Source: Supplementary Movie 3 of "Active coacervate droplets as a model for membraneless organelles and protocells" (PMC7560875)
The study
The authors mix a short synthetic peptide with RNA (poly-U) in buffer, with no cells, and add a chemical fuel (EDC). The fuel converts the peptide into a short-lived, more positively charged form designed to bind RNA and form liquid droplets; this form spontaneously hydrolyses back to the precursor. They study how this reaction cycle controls droplet behaviour.

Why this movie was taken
It is a confocal timeseries following one droplet closely. The sample holds 23 mM peptide precursor and 4.1 mM poly-U, with 25 mM EDC added according to the supplement (the related figure legend says 20 mM). The RNA is labelled by hybridised Cy3-A15; the image appears false-coloured, from dark blue (low signal) through purple and orange to yellow-white (high signal). Single panel, 311 frames. The printed clock runs from 00:00 to 02:00, presumably min:s, about 0.4 s per frame; its zero may not be the moment of fuel addition. Scale bar 5 µm.

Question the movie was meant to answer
How do the shape, size and RNA signal of a single droplet behave over time during the fuel-driven cycle?

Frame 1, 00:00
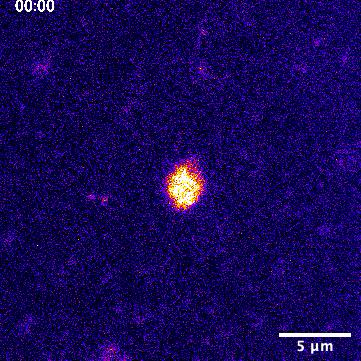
This is a cell-free mixture in which a short peptide and poly-U RNA condense only while chemical fuel keeps the peptide activated. EDC converts the precursor's acidic groups, probably to a cyclic anhydride, removing negative charge so that the remaining positive charges can bridge the RNA's phosphates. Many weak, reversible contacts then separate into a liquid, RNA-rich coacervate. Water continually hydrolyses the activated peptide back to a poor RNA binder, so a droplet lasts only while activation keeps pace with hydrolysis. The experiment asks how that balance shows up in one droplet's size, shape and RNA content, much as enzymes might control a membraneless organelle.

At clock zero the droplet already exists, so enough activated peptide must be present to hold RNA together. Cy3-A15, which reports poly-U, is strongly concentrated in a body about 2.5 by 3.5 µm and scarce in the surrounding solution. The droplet is not quite round: it is slightly elongated, with a dimmer fringe at one end. A relaxed liquid should be spherical, so this may reflect recent fusion, uneven composition, or motion during the scan. Faint specks elsewhere are probably small or out-of-focus condensates. One frame cannot show whether it is growing or dissolving, and the near-saturated signal could hide internal differences.

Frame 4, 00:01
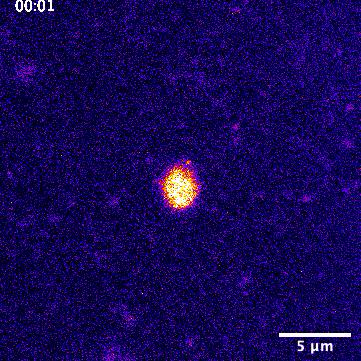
The droplet holds its RNA over this second, with no net growth or dissolution visible. Cy3-A15 stays strongly concentrated in a body of about the same size, so the activated peptide still retains poly-U. One second is probably too short for the fuel cycle to change the droplet's composition noticeably.

The droplet remains slightly elongated throughout while its edge fluctuates, which makes scan motion alone a less likely cause of its shape. Slow relaxation after a fusion, uneven composition, or repeated contact with small condensates remain possible. The dim fringe at one end is less extended now, and a small RNA-rich speck sits at that edge. It could be a condensate about to merge, a fragment leaving, or one merely passing by.

The droplet shifts only a few tenths of a micrometre, whereas the faint specks come and go between successive scans. That fits submicrometre condensates diffusing through the focal plane, a possible supply of material for fusion, though no merger is resolved here.

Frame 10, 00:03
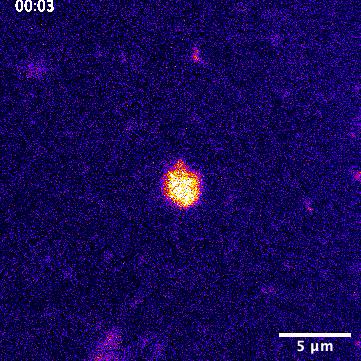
The droplet keeps its RNA and its size over these two seconds, but it now carries a small RNA-containing bump that stays attached. The speck seen earlier at its edge remains joined at the same end in successive scans, shifting slightly along the rim and becoming a broader-based nub, so a chance passer-by is now unlikely.

The nub is a few tenths of a micrometre across with a weaker Cy3-A15 signal than the body, either because it holds less poly-U or because it only partly fills the optical section. In many simple coacervates, surface tension would flatten so small a bump in well under a second. Its persistence therefore suggests high viscosity, very low surface tension, or a condensate that adheres without fully merging. A bud forming as the droplet loses material is also possible, but neither absorption nor release is visible.

Small specks still change between scans, while a few diffuse patches stay put, probably larger out-of-focus condensates.

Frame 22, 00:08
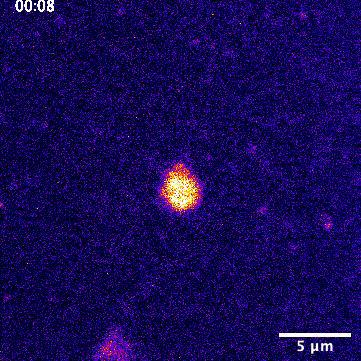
The droplet stays loaded with RNA and close to its earlier size, so the activated peptide still retains poly-U with no detectable net gain or loss over these five seconds. The dimmer nub remains on the same end, narrowing and broadening from scan to scan without clearly being absorbed or released. If it is a half-micrometre condensate fusing by surface tension, merging this slowly would imply a very viscous interface or core.

The droplet also hardly travels. A free sphere this size in water should diffuse a micrometre or more in five seconds and turn noticeably, yet this one shifts only about 0.2 µm and keeps its nub pointing the same way. It is therefore probably resting on or stuck to the chamber surface, and a pinned contact edge could help hold its uneven shape, an option not considered earlier. The small specks still change between scans, as freely diffusing condensates would, while the large diffuse patch nearby persists.

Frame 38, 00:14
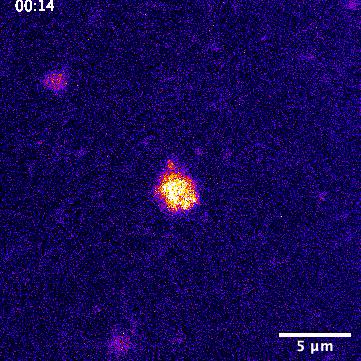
The droplet keeps most of its RNA and bulk over these six seconds, but its outline becomes less round. The nub, broad at first, moves toward one shoulder and ends as a narrow tip joined to the body by a dimmer neck. A shallow notch also appears in the opposite edge during the last second or so. The tip could be a poorly merged condensate being pulled outward or a fragment beginning to leave. Uneven loss of activated peptide could weaken cohesion in this way. Cy3-A15 now totals about 5% less than at the start, with saturation probably hiding some of the fall, so slow RNA loss may already have begun. Complete separation is not visible, and the notch may be scan noise.

The nub's shift and the tilt of the long axis suggest that the droplet turned slightly, so any surface attachment is probably loose. Contrary to earlier notes, the large diffuse patch is not stationary: it wanders by more than a micrometre. Another enters the optical section at the end. Such mobile neighbours make the central droplet's near-fixed position more consistent with tethering.

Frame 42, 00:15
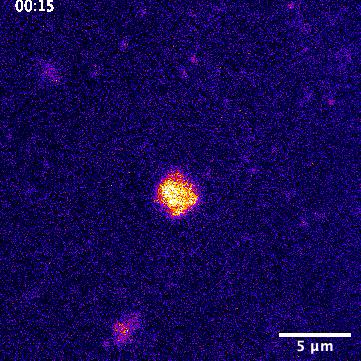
The droplet keeps its bulk over this second, and the narrow tip does not visibly break away. It first shortens against the body, is barely distinguishable in a nearly smooth outline, reappears as a small point, and ends as a broad, dim cap. This back-and-forth argues against steady pinch-off and is not clear evidence of completed fusion. The tip is probably a loosely joined condensate, or a soft part of the droplet, that rocks in and out of the optical section. The opposite notch also comes and goes, ending as a blunt bulge, so it is not a lasting loss of material.

The mobile condensate below now looks elongated, with a brighter core and a dimmer lobe. If that is not blur from its motion during the scan, unevenness is not unique to the tethered droplet, so surface pinning alone cannot explain it. Incomplete merging would do so, but so would break-up: in a companion recording of the same mixture, smooth round droplets become lobed and patchy as they decay. The other large neighbour dims, either by drifting out of focus or by losing RNA.

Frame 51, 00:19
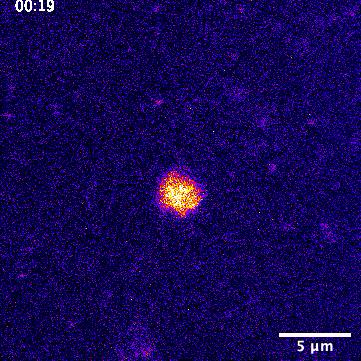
The droplet holds its roughly 3 µm size over these four seconds, but it is slowly losing RNA signal: Cy3-A15 is now about a tenth below its starting level, and fewer points in the body are saturated. Hydrolysis has therefore probably begun to outpace activation, although bleaching may contribute. The dim cap briefly sharpens into a small point around 00:16, and the point is gone by the next scan. A small condensate could have merged, detached or left focus, and the scans cannot tell these apart.

The droplet is now nearly as wide as it is long, yet its rim stays angular. The bulge on the side opposite the cap recurs as a blunt corner through most scans, so it is more lasting than the last note implied. Corners on several sides fit a viscous or partly gelled droplet, poorly merged pieces, or a droplet losing cohesion unevenly, better than a single attached nub.

The droplet shifts by only about 0.2 µm, still consistent with tethering, while the large condensate below drifts toward the field's edge and dims. A bright speck lasting one scan shows how quickly small condensates cross the optical section.

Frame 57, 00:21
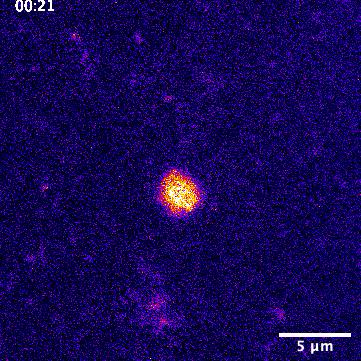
The droplet keeps its roughly 3 µm size over these two seconds while its poly-U signal continues its slow decline, to about nine-tenths of the starting level, so activation probably no longer matches hydrolysis. The sharp point on its lower edge is lost in about one scan, leaving a dim rim there, while the upper end tapers and the flanks become smoother. Corners that change this fast weaken the earlier suggestion of a gelled body. A soft, fluctuating surface, small pieces joining or leaving, or slight rocking fits better, although scan noise contributes. A speck and a dim bump appear beside the upper shoulder without a resolved merger.

A large neighbour, probably the one that was fading at the field's edge, is now 2–3 µm nearer the droplet and brighter, probably after re-entering the optical section. It shows two RNA-rich cores about 1.5 µm apart within a diffuse halo. They travel together for several scans. They may be adhering condensates, but a single droplet thinning into brighter remnants would look the same, and two independent neighbours remain possible. It is still several micrometres away, so it is not feeding the droplet.

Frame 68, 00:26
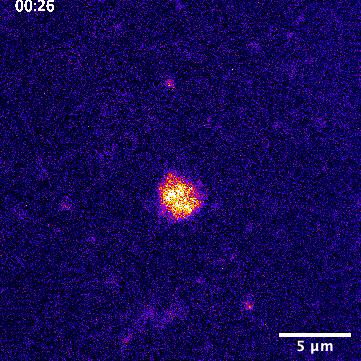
The droplet keeps its roughly 3 µm size over these five seconds but not all its RNA: Cy3-A15 is down to about 87% of its starting level, which suggests that hydrolysis is outrunning activation. Its surface becomes more lobed at the same time. A small point forms at the upper end by 00:22 and recurs in nearly every scan to 00:26. A dim skirt appears on the lower flank from about 00:23, and a corner on the opposite side sharpens at the end. Lobes lasting several seconds could reflect high viscosity, low surface tension or small condensates adhering without merging. Because they develop while RNA signal falls, patchy loss of cohesion is now at least as likely, although no fragment is seen leaving. The droplet shifts only about 0.3 µm, as if tethered.

The large neighbour's two cores look like one near 00:24, separate again at 00:25, then fade into a faint, drawn-out patch. The apparent union was therefore not fusion. The neighbour may have turned or left focus, or it may be dispersing as its own RNA contacts fail.

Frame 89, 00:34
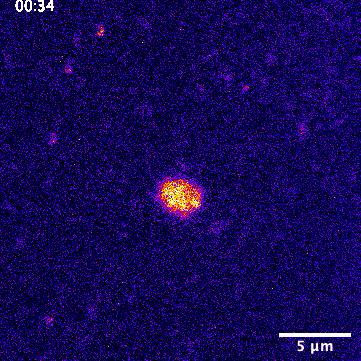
The droplet continues to lose RNA, from about 87% to 78% of its starting Cy3-A15 signal, and a small RNA-rich piece moves in and out at one flank. A patch lies against the flank at 00:26, a compact piece somewhat under 1 µm across stands just clear of it at 00:27, and haze touches the flank again at 00:28. At 00:30 the piece is joined to the droplet by a dim bridge, then stands clear of it at 00:31. Only a point on the flank remains in the next scan, and the flank is smooth by 00:32.

If this is one piece, staying close for over four seconds suggests adhesion, since free diffusion would probably have carried it away. Contact followed by a clear gap, on a droplet that is losing RNA, fits a fragment being shed better than fusion. The authors describe this recording as showing loss of mini-fragments, and such a piece matches that. A visitor that adhered briefly is still possible. The piece carries roughly 5% of the droplet's in-plane signal, and a faint patch about a micrometre off the same flank at 00:32 and 00:34 may be it leaving focus.

From about 00:27 that flank also carries a bright lobe set off by a dimmer seam, so cohesion may be weakest there. The upper point is lost by about 00:30.

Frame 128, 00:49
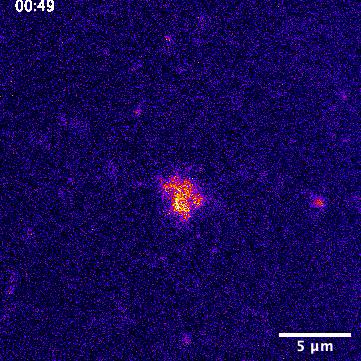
The droplet is losing RNA faster and losing cohesion with it: Cy3-A15 falls from about 78% to 60% of its starting level, as expected if too few activated peptides remain to bridge poly-U. It is still a compact oval at 00:36, its interior is clearly uneven by 00:42, notches deepen from 00:44, and by 00:49 the brightest material forms a three-armed body with dimmer gaps inside a diffuse halo. The faint outer span stays near 3 µm while the bright core shrinks, so the droplet thins from within as well as at its surface. Bleaching or defocus could dim it, but would not easily carve these gaps.

A fragment probably leaves at 00:36. The flank tapers to a point with a faint patch beyond it, and in the next scan a compact condensate lies about 4 µm from the droplet's centre on that side. It then moves outward, to about 5 µm by 00:39, 7 µm by 00:44 and nearly 10 µm by 00:49. The separation itself falls between scans, so a passing condensate is not excluded. A small bud recurs on the upper shoulder from about 00:39 and becomes one of the arms. The earlier lobes may partly have been the first signs of this weakening.

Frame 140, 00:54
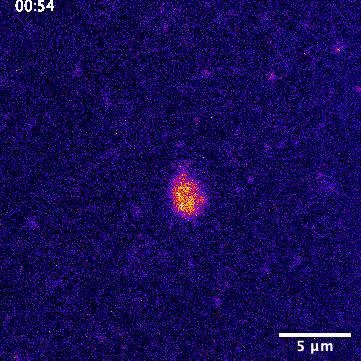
The droplet pulls into a more compact shape while still losing RNA: Cy3-A15 falls from about 60% to 54% of its starting level, so this is a change of form rather than a recovery. By 00:54 it is an oval about 2.2 by 3.2 µm, with one arm left as a small flank lobe. Remaining activated peptide evidently still bridges enough poly-U for surface tension to gather what is left. Rotation or defocus may have exaggerated the earlier gaps.

One of the three arms probably leaves instead of retracting. The arm at the upper shoulder fades at 00:50, and by 00:51 a separate dim patch lies just off the same shoulder. A plume joins the patch to the droplet moments later, and a compact condensate sits about 2.6 µm from the droplet's centre at 00:52. It is seen against the shoulder once more at about 00:53, then is gone, and the end is rounded. Fragment release, perhaps where hydrolysis has locally weakened cohesion, fits this order best, though a passing condensate that briefly adhered would look similar. A dim point returns at the same end by 00:54, suggesting a recurring weak or sticky site.

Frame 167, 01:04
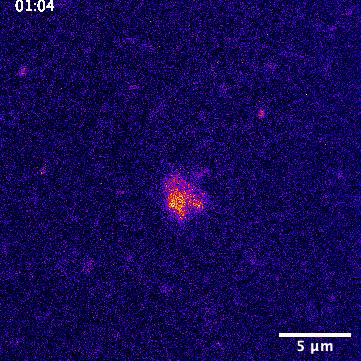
The droplet goes on losing RNA, from about 54% to 45% of its starting Cy3-A15 signal, and after some seconds in a compact form it loosens again. Up to about 00:59 it is compact, with the flank lobe jutting out at 00:56 and then drawn in. From 01:01 that side broadens. By 01:04 the label is concentrated in one core, the flank lobe is set off by a dimmer gap, and the upper end has faded. The span of its faint outline stays near 3 µm, so poly-U is thinning unevenly inside. Patchy hydrolysis of activated peptide, leaving too few bridges in places, would explain this; a turning, non-round droplet partly leaving focus could look similar.

A small condensate interacts with the upper shoulder. A faint patch lies a little over 3 µm from the droplet's centre at 01:00–01:01, and by 01:02 a compact condensate sits at 2.6 µm, nearly touching the shoulder. It is not seen in the next scan, and a faint patch is back beside the shoulder at 01:03–01:04. This order looks more like a condensate that came close and stuck loosely than a fragment leaving, but a piece shed out of the optical section could swing back the same way. Neither fusion nor complete separation is visible.

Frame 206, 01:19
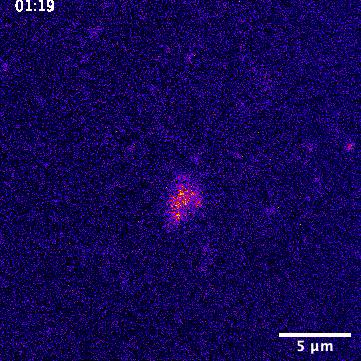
The droplet keeps losing RNA at a steady rate, from about 45% to 27% of its starting Cy3-A15 signal, as expected if hydrolysis is outpacing activation and too few charged peptides remain to bridge poly-U. Its shape tightens once more: by 01:07 the flank lobe has rejoined the bright core, so the gap at 01:04 was temporary. By 01:17 the strongest signal is a narrow oblique strip, and at 01:19 patchy RNA-rich spots remain in a diffuse halo still about 3 µm long. Bleaching alone would not reshape the droplet, although defocus or rotation could contribute.

The clearest sign of shedding so far is at the upper end. At 01:17 it draws out into a thin curved arm with a small knot at its tip, while a faint tail extends from the opposite end. Over the next scans the knot becomes a compact spot at about 2.4 µm from the droplet's centre, then stands clear at about 3 µm. A weak plume still trails toward it at 01:18–01:19, after which it is lost. A stretched arm followed by a separate piece fits a mini-fragment pulling free.

The patch at the upper shoulder persists at 01:07 and is gone by 01:09. Condensates about 3 µm from the centre at 01:10–01:12, and farther out on the same side by 01:14, may be another departing piece or passers-by.

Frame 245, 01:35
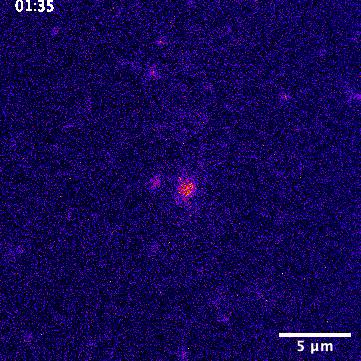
The droplet's RNA-rich core shrinks from about 1.6 to 1.1 µm across at half its brightness, and total Cy3-A15 falls from about 27% to 16% of its starting level. This fits hydrolysis removing activated peptide faster than the remaining fuel replaces it, so that poly-U is released. At 01:22–01:27 the RNA-rich material gathers briefly and then narrows to a strip. Its brightest part dims sharply by 01:30, and from 01:32 one compact core remains in a faint halo.

The core tightens and brightens slightly by 01:35, so enough peptide remains locally to keep RNA condensed. It sits nearly 1 µm from the former centre, toward the upper end, so the lower part was probably lost preferentially, although drift or defocus could contribute.

A mini-fragment probably comes off as this happens. At 01:30–01:31 the droplet extends an arm to one side, and by 01:33 a compact piece somewhat under 1 µm wide lies about 2.3 µm from the core on that side. It remains about 2 µm away at 01:35 and carries roughly a tenth as much signal as the remaining droplet. The moment of separation is not resolved, and small condensates pass repeatedly, so it could still be a visitor.

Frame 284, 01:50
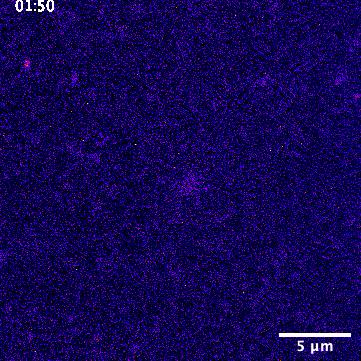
The droplet's RNA-rich core is now all but gone, with about 5% of the starting Cy3-A15 signal left, as expected once hydrolysis leaves too little activated peptide to bridge poly-U. The loss is uneven in time: the core loosens at 01:37, gathers into a bright spot by 01:40 with a dim arm at its upper end, and is a short oblique strip at 01:45. Between 01:45 and 01:47 the bright centre collapses, and by 01:50 only a faint haze about 2 µm across remains. Because condensation depends on many cooperative contacts, the last core could fail abruptly once peptide falls below a threshold.

The haze stays near the core's position, so sideways drift does not explain the loss, though sinking or rising out of focus could add to it. Small condensates elsewhere remain visible, so bleaching alone is unlikely and some peptide probably still binds RNA.

The small neighbour swings between about 1.4 and 3 µm from the core, is bridged to it at 01:36 and again at 01:40, and is lost by 01:42. That to-and-fro suggests a loosely held fragment, and fusion at the end is unresolved. A second small piece then appears on the opposite side, about 2 µm from the core between 01:43 and 01:46, while the core itself fades. It may be another fragment, or the same one after crossing behind the core.

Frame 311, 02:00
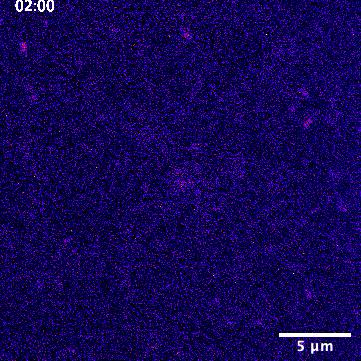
The droplet has reached the end of its visible life as a compact RNA-rich body, but a trace persists. The haze of Cy3-A15, only a few percent of the starting signal, spreads and nearly merges with the solution by about 01:55, then shows a faint, patchy centre at 01:57–02:00, still within about 0.5 µm of its earlier place. That flicker is too weak to call re-condensation.

Freely dissolved RNA should spread beyond 2 µm within a second or so, so haze lasting ten seconds suggests poly-U still loosely bridged by residual activated peptide, held on a surface, or condensed just out of focus. The last note's abrupt, threshold-like collapse is therefore less certain, since loss of focus may have exaggerated it.

Condensates around half a micrometre wide still cross the optical section but are now scarcer: just under two per scan, compared with about three between 00:30 and 01:00, and the brighter ones are down to about a third. They too are probably dissolving, though a few outlast the droplet. With a related peptide, small surviving fragments have been attributed to solid speckles rich in long poly-U (PMC13485242), which could apply here. Overall, slow RNA loss gave way to uneven thinning, probable shedding of small fragments, shrinkage and near-disappearance, as expected when hydrolysis outlasts the fuel.

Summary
Activated peptide holds this RNA droplet together. EDC turns the peptide's acidic end into an anhydride, raising its charge from +1 to +3 in the peptide this group uses (PMC9400878), so it can bridge poly-U; hydrolysis keeps undoing this. The recording seems to begin as the droplet starts to decay. Its Cy3-A15 signal declines from the outset: to about 90% of the starting level by 00:20, 78% by 00:34, 60% by 00:49, 45% by 01:04, 27% by 01:19, 16% by 01:35 and 5% by 01:50. The first 20 seconds are slow and partly masked by saturation; from then until about 01:17 the loss is nearly constant, at about 1% of the starting signal per second. The rim forms points and lobes, then the interior becomes uneven, with a three-armed body at 00:49. The shape gathers at 00:54 and 01:07, but the RNA signal does not recover. Small pieces appear beside the droplet at 00:27–00:31, 00:36, 00:51–00:53, 01:17–01:19 and 01:33–01:46, several after an arm or point on the same side. By 01:32 one small core remains; it collapses between 01:45 and 01:47, leaving a faint haze to 02:00. The likely cause is hydrolysis outpacing activation, though neither fuel nor peptide was measured here.

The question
The movie answers most of it. RNA signal falls steadily, shape becomes irregular as it falls, and size follows. The faint outline stays near 3 µm until about 01:19, while the bright core narrows from about 2.5 µm across at 00:00 to 1.9 µm at 01:04 and 1.1 µm at 01:35, so the droplet thins inside as well as shrinking. The authors describe the movie as showing loss of mini-fragments. The arm and knot at 01:17–01:19 and the piece moving outward from 00:36 support that, but each separation falls between scans or partly out of focus. Formation and growth are not shown. One optical plane cannot fully separate RNA loss from defocus, turning or bleaching, although droplets earlier in the cycle, in a companion recording, keep their brightness for over a minute.

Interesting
The droplet loosens and regathers at 00:49–00:54 and 01:04–01:07 while its RNA signal keeps falling. Surface tension may be gathering what is left, or a ragged droplet may be turning. I am fairly sure the shape changes are real, less sure that they are internal. Fast 3D imaging with labelled peptide would test this.

Why a droplet should shed pieces rather than dissolve smoothly is open. In a companion recording, round droplets turn patchy and break into specks, and with a related peptide surviving fragments were attributed to solid speckles of long poly-U (PMC13485242). That is a reasonable guess here. Repeating the experiment with RNA of uniform length would test it.

The droplet stays nearly in place while its neighbours wander, and some pieces linger beside it for seconds. Surface adhesion could pin both and distort the break-up. Tethering is likely; its influence on decay is a guess. Passivated chambers or suspended droplets would show whether decay changes.

